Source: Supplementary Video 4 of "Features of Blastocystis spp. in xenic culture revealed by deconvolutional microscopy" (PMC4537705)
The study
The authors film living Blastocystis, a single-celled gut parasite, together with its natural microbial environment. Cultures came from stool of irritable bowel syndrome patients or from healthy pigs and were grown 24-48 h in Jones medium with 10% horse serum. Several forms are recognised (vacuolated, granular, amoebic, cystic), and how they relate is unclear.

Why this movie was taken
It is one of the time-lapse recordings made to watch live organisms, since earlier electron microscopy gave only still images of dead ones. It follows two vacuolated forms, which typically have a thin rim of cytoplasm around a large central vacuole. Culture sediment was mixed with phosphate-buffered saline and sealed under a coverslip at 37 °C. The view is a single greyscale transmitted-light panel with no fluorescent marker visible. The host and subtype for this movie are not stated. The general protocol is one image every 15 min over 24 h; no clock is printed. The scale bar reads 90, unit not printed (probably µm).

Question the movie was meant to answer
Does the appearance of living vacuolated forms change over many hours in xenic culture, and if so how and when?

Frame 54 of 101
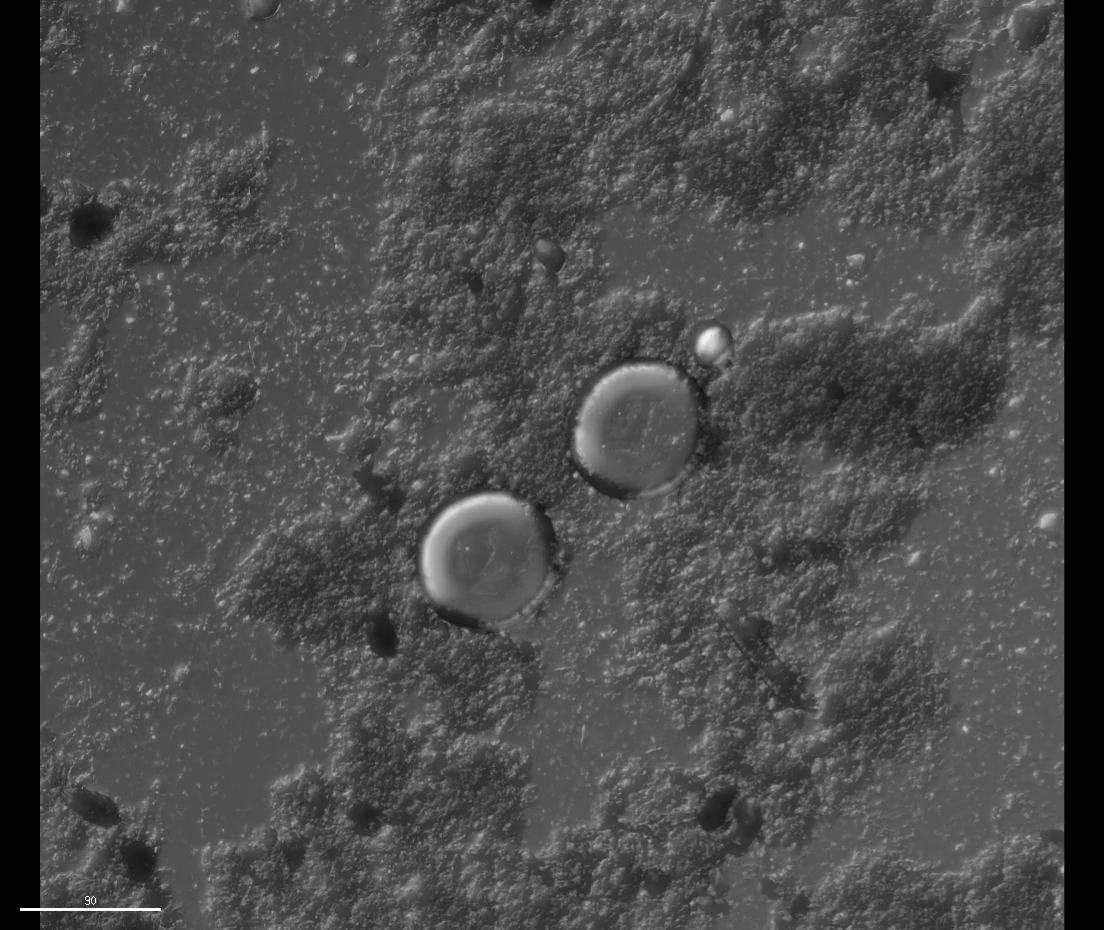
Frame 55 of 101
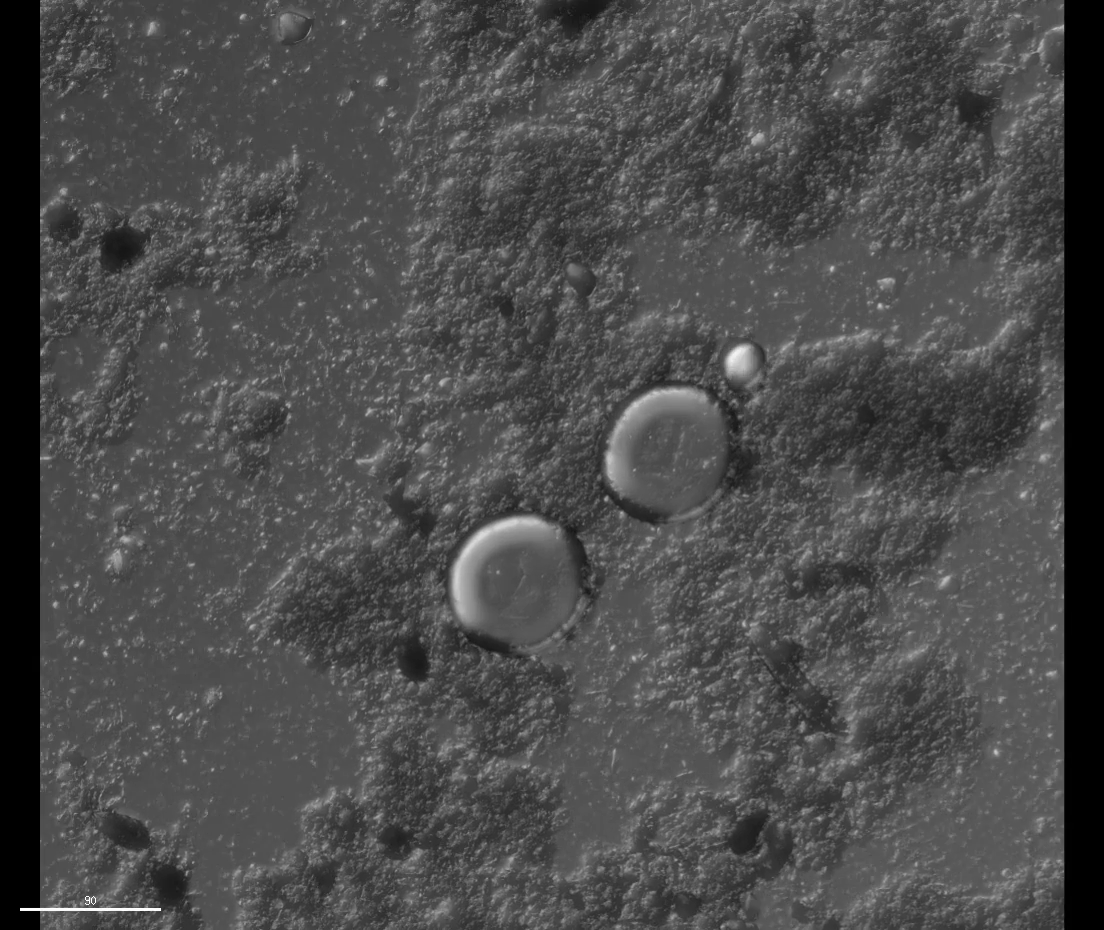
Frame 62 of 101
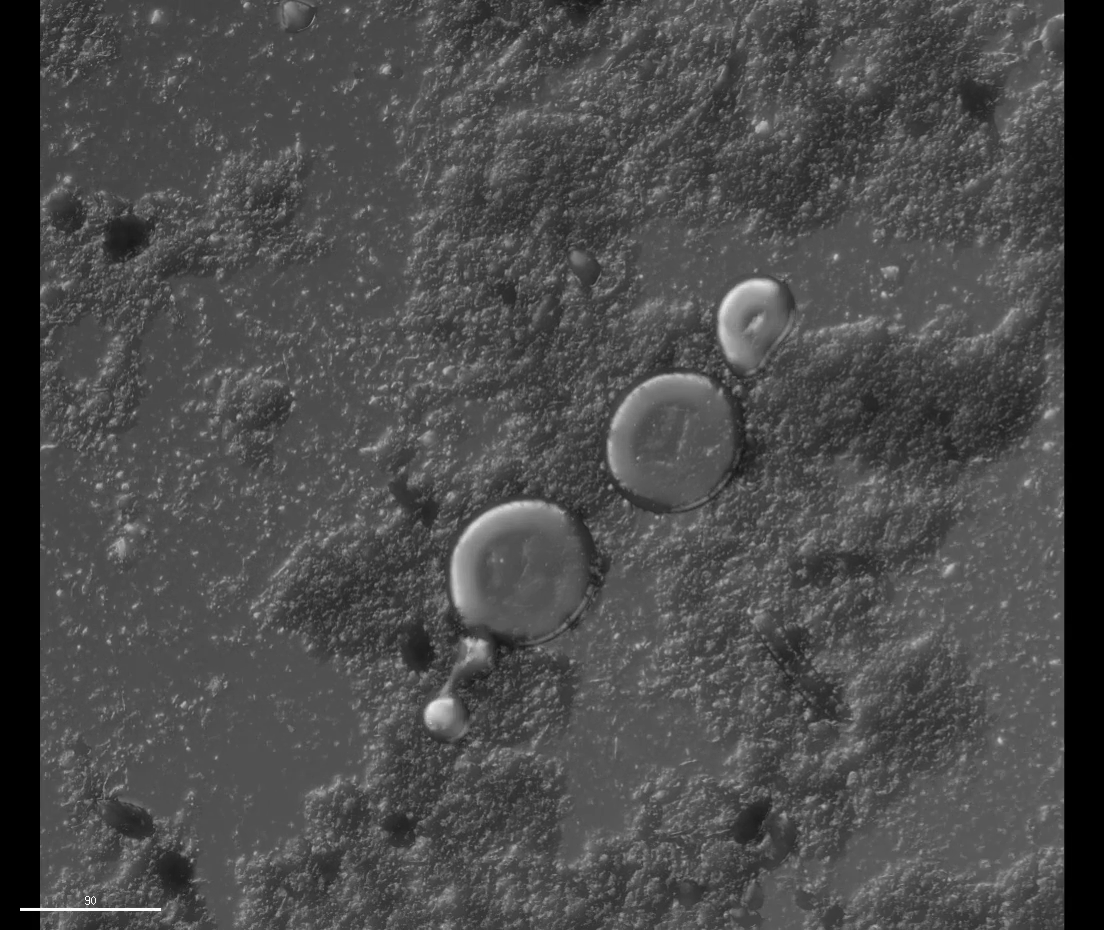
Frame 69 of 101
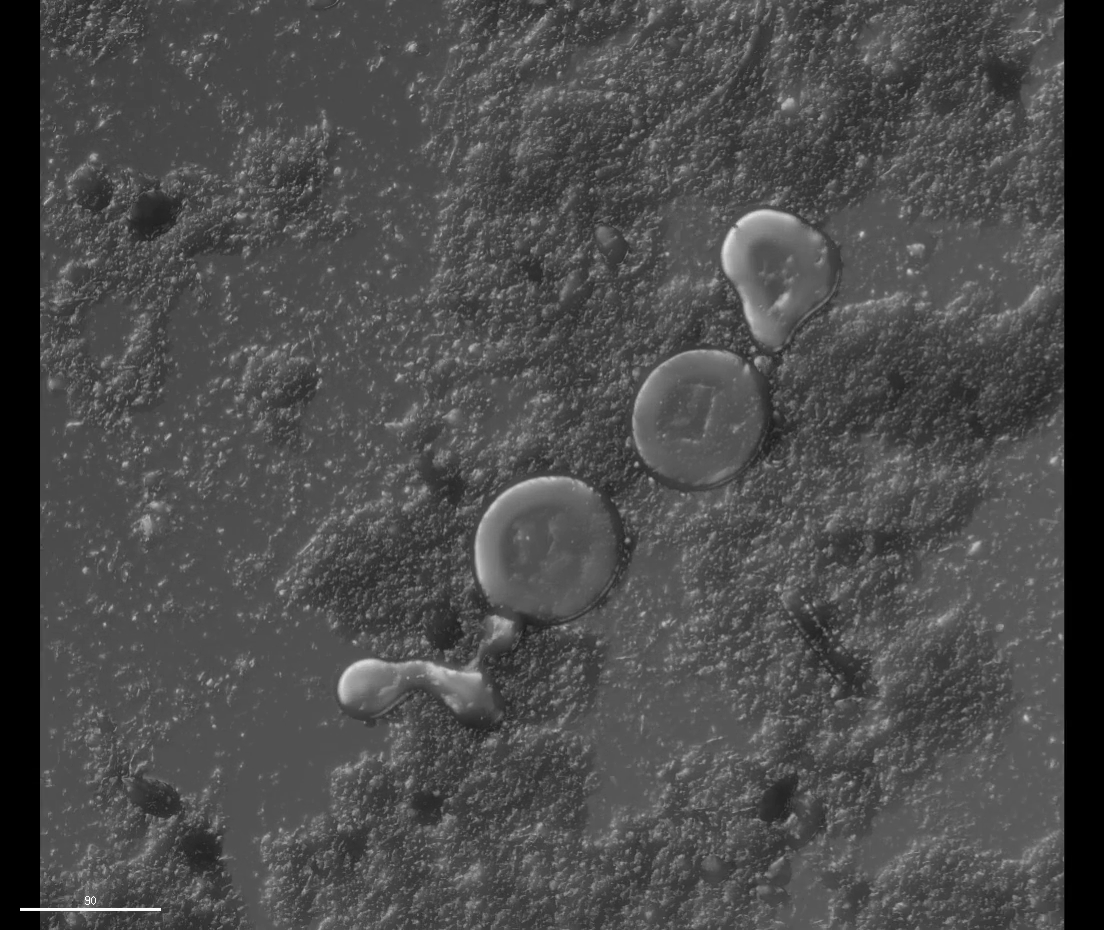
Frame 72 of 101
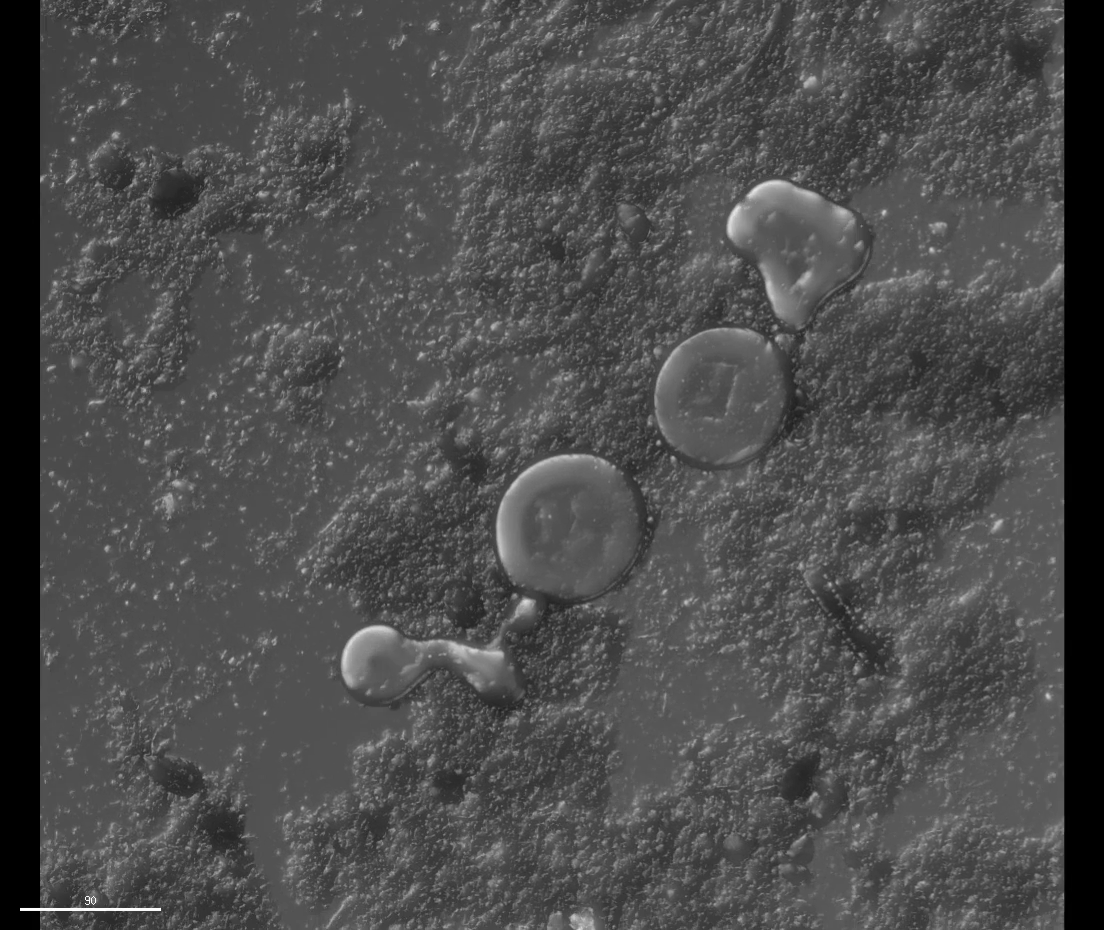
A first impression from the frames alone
Both long-stable, round vacuolated cells give rise to strongly refractile, deformable bodies while the parents stay round. Seen: after about 50 frames of quiet change, a small refractile body appears beside the upper cell (present at 54, absent at 51). At about frame 60 a knob appears on the lower cell and becomes a stalked bulb, then a lobed arm. The lower stalk visibly joins the cell; the upper body shows only a tapered end and beads in the gap. There is no furrow, and the parents do not collapse. Inference: localised release of contents through a weak point (a large bleb or vacuole herniation) fits better than binary fission. Budding-like reproduction or release of an amoebic form from a persisting shell is the more novel alternative. The background lists forms whose relationship is unclear, so a round form producing an amoeba-shaped body bears directly on that question.

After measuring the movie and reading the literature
Round gut parasites slowly push out lobed blobs
In one film, both of the two round Blastocystis cells widened for about 13 hours and then each pushed out a smooth lobed blob from one spot while staying round, an event the authors already published as extruded material and not as a newborn amoeba-shaped cell.

The decisive tests for cause cannot be run here: these two cells have no nuclear or membrane dye, no z-stack and no measured gap between slide and coverslip. What follows separates what is seen from what is inferred.

Seen, in 2 of 2 cells of one movie: a bright body appears abruptly at one place, at frame 53 beside the upper cell and at frames 60-61 on the lower. Both bodies then grow, the lower bulb reaching roughly its parent's outline area. A stalk visibly joins the body to the parent in one of the two; the upper link is unresolved. Both parents stay round and unfurrowed.

The first description needs correcting. The parents were not stable: they widened from the start. Nor did they shrink once extrusion began: from frame 53 to 101 diameters rose from 134 to 147 px and from 142 to 161 px, apart from one small dip in the upper trace, at constant magnification. Rim shading rose before onset and fell afterwards in both cells, with a partial late recovery in the upper. This fits swelling followed by loss of height, though shading is only a proxy.

The source paper reports the event. Fig. 9 is this movie, and the text describes 13 h of enlargement and then 11.5 h of viscous extrusion from a single point with deflation. It also raises the amoebic-form alternative and finds no support, because a similar shape on another slide lacked discrete nuclear DAPI signal. A later flow-cytometry paper found no evidence for budding and, in two of three subtypes, amoeboid forms with prominent pseudopodia only among non-viable cells.

Inferred: contents escape through a local opening after swelling, without birth of a cell. Whether the opening is an active pore or a passive failure is untested. I first favoured squeezing under a sinking coverslip. Debris clumps do lighten, 42 of 45 after frame 51 and 34 of 45 before, but bright debris also lost contrast and rim shading rose before onset. Those results count against squeezing as the trigger, so I lowered it to a possible contributor. Release of an amoebic form remains unlikely but not excluded; the lobed bodies do resemble the amoebic forms pictured in Fig. 1.

The other three movies show different forms and events and cannot test repeatability. What is left as new is small: in these two cells, published 'deflation' is not accompanied by a smaller outline. Beads to measure gap height, fixed spacers, and nuclear and membrane dyes on the same cells would settle the cause.

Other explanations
1. Squeezing between slide and coverslip as the main driver, about 25%. For: outlines keep widening while relief falls; 42 of 45 dark debris clumps lighten from frame 51 to 101 and 34 of 45 from 11 to 51, none darkening; the authors mention dehydration. Against: relief rises before onset, opposite to simple flattening; bright debris peaks also fade (median -3.4, n=92, against about 9 grey levels for dark clumps), so part of the lightening is contrast loss; mat sharpness is non-monotonic; edges were sealed; gap not measured.
2. Active osmoregulation through a pore, with deflation (authors' reading), about 25%. For: swelling, then outflow with falling relief; pores in another cell. Against: steady one-way outflow, no osmotic test, no shrinking outline.
3. Amoebic form leaving a persisting shell, or budding, about 5%. For: lobed shape like the starred amoebic forms in Fig. 1. Against: no locomotion, retraction or separation seen; spread follows free space; no nucleus in the look-alike.
4. Binary fission, below 1%: no furrow, bodies start tiny.
5. Debris, gas or another cell, below 3%: same stepwise start at both rims, visible stalk in 1 of 2.

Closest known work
PMC4537705 (source, opened, read in full): same movie, same event, same amoebic-form alternative. Left as new: only that the outlines of 2 of 2 parents do not shrink during the published 'deflation', while relief falls.
PMC4664278 (opened at passages): flow cytometry; amoeboid forms with prominent pseudopodia restricted to non-viable ST1 and ST4 cells (rare, 0.1%, in viable ST7); no evidence for budding or plasmotomy. No live extrusion.
PMC4966910 (opened at passages): drug-induced granule formation; different process.
PMC3305450 (opened at passages): lists the four forms; no extrusion in the passage returned.
Seven searches of open titles and abstracts found no other live extrusion; that is not proof of absence.

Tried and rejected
Squeezing as the leading explanation was my first choice and was lowered after rim relief proved to rise before onset and bright debris also lost contrast. Zoom change rejected. Brightness or saturation change rejected. A field jump triggering the upper onset rejected: the first jump is at frame 55. Mat sharpness as a focus test inconclusive. Optical-path integral unreliable for the upper cell. Early lower-cell fits run small, so early growth rates and early lower relief are not used.

